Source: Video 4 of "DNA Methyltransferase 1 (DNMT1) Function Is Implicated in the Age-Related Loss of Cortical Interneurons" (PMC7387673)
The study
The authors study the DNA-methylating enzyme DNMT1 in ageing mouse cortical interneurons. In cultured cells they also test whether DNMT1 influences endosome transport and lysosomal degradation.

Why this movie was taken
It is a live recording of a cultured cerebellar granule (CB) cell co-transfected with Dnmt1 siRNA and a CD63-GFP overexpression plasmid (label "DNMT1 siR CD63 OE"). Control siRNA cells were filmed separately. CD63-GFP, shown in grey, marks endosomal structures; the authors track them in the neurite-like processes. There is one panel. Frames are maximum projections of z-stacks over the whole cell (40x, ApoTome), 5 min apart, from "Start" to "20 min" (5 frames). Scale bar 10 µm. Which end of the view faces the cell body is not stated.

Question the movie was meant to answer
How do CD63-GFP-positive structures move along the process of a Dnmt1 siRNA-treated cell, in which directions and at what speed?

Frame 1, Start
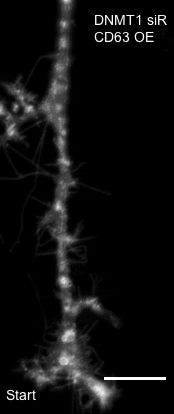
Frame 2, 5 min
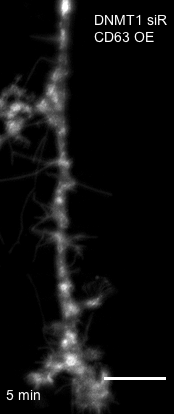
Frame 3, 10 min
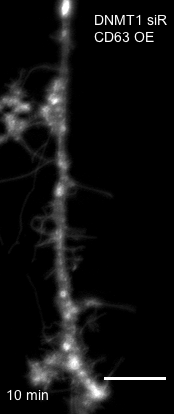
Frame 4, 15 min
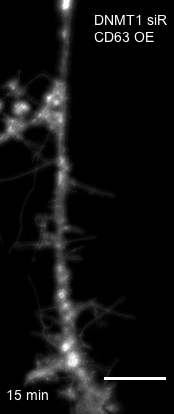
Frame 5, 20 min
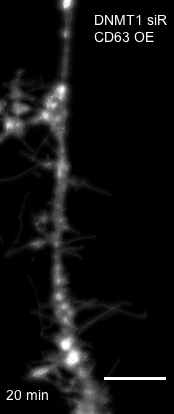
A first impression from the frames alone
A shaft segment drains and thins while the neighbouring junction fills and its swelling gains a sharp edge. Seen: the shaft beyond the junction narrows at every frame (about 2.7 to 1.1 µm by the notes) and loses several puncta, while the junction collects bright CD63 bodies. The gradual taper at Start becomes an abrupt step by 15-20 min. The swelling's edge and a filopodium rooted beside it slide the same way. Inference: membrane and cytoplasm moved in bulk toward the branch point, so part of the apparent endosome transport may be neurite deformation. One clear punctum in the thinned segment stays nearly still from 5 min, so material was not simply swept along uniformly. Tension, local contraction or early light-induced beading could all drive this.

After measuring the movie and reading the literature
Nerve-cell process thins while its branch point fills
In one cultured neuron-like cell, over 20 minutes, a stretch of its process shrank to about half its width while the neighbouring branch point gained a similar amount of labelled material; other parts of the same process did not deform, and the cause is untested.

In 1 of 4 filmed cells, a process changes shape in 20 minutes. Beyond a large side branch, the shaft (rows 50-80) narrows from about 2.2 to 1.1 µm, while shaft below the branch keeps its width. The thinning segment loses 52% of its CD63-GFP signal and the branch junction gains 43%, with the same sign for 15 of 15 boundary choices. The swelling's upper edge slides about 4.5 µm toward the branch and steepens from 5 min, and one filopodium beside it slides the same way until at least 15 min. The observation stands, except that rows 30-50 do not narrow at every frame. A punctum there is still from 5 min.

Several measurements limit the reading. The junction gains more than the segment loses, the whole field brightens 8.5%, and about half of the junction's gain is bright bodies, so this is not a closed transfer. The shaft-reference test is the most important. In the mid-shaft, a punctum travels about 34 px past filopodial bases that stay in place within a few pixels. That movement is relative to the cell surface, as real transport should be. The first reader's suggestion that apparent transport is partly deformation therefore holds at most at the junction, and the similar speeds (13.5, 15.5 and 16.5 µm/h) do not imply a common cause.

Defocus, fading and drift are unlikely: the thinned shaft's edges sharpen, other regions keep their signal, and neighbouring filopodia stay put. The best reading, about 60%, is local redistribution of labelled membrane and bodies into the branch point. Cargo-driven change in width or a second process unzipping beside the shaft remain possible. Movement of cytoplasm and the driving force are untested, since there is no fill, actin or tension marker.

The full pattern appears in none of the 3 other movies. Strong redistribution between neighbouring windows also occurs in 1 of 2 control cells, weakly in the other Dnmt1 cell and not in the other control. Nothing here ties it to Dnmt1.

The paper does not describe the event. It measured vesicle displacement between time points with no stated shaft reference; Fig. 5 and Supplementary Figs S1-S4 do not show it. The nearest opened paper, PMC5544698, reports bulk movement in neurites at 13-18 µm/h during elongation. What is left as new is a single example of a segment thinning beside a filling branch point: a modest, ordinary case of neurite reshaping.

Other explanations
1. Endosome transport into the junction, shaft width following the cargo: about 20%. For: puncta leave, large bodies gather, and mid-shaft cargo really moves relative to the surface at a like speed. Against: the filopodium root slides and diffuse label thins.
2. A second process beside the shaft unzipping toward the junction: about 10%. For: the right edge stays straight and the lost width is mostly on the left. Not excludable in projection.
3. Segment left focus: about 5%. Against: normalised edge gradient rises at rows 40-60 (0.22 to 0.28-0.33), other regions flat; stack over whole cell. Raw stacks would settle it.
4. Bleaching, gain or display scaling: about 3%. Lower shaft -9% and field +8.5% against -52% and +43%.
5. Drift: about 2%. Filopodia at y 181-185 stay within about 3 px against 28 px of edge movement.
Mechanisms inside the main reading, none testable: contraction or tension; actin wave (published waves 2-3 µm/min; here 0.22 µm/min); light-induced beading (no serial beads, no light-dose control).
Dnmt1 effect: not supported; 1 of 2 controls redistributes as strongly.

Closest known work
Nearest: PMC5544698 (opened in passages): docked mitochondria and microtubules move in bulk at about 13-18 µm/h in chick neurites. Same: bulk movement at this speed. Differs: forward with growth cone advance; no draining segment, filling branch point or CD63.
PMC4805541 (opened in passages): actin waves carry a widened region of shaft; about ten times faster.
PMC5660205 (opened in passages): tension-linked axon thinning over minutes; along the whole axon after stretch or drugs.
PMC5532600 (opened in passages): dilation in the leading process of migrating neurons; before nuclear movement.
PMC7105375 (abstract only): actomyosin rings set axon diameter.
Left as new: one example of a segment thinning while an adjacent branch point fills, in a CD63-GFP cell. The search was 10 title/abstract queries, so absence is weak evidence.

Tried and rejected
Deformation as a general explanation of moving puncta (mid-shaft punctum passes fixed filopodial bases). Dnmt1-specific redistribution (control Video 2 as strong). Focus loss, fade and drift. Boundary choice (15 of 15 same sign). Bright bodies alone making the gain (about half remains after capping). A closed mass balance (gain exceeds loss, field +8.5%). Narrowing at every frame over the whole segment (rows 30-50 not monotonic). Slope at Start (filopodium there). Shaft thinning in Video 3 (clear shaft width about constant). Some patch registrations failed (left filopodia; two patches) and were not used.

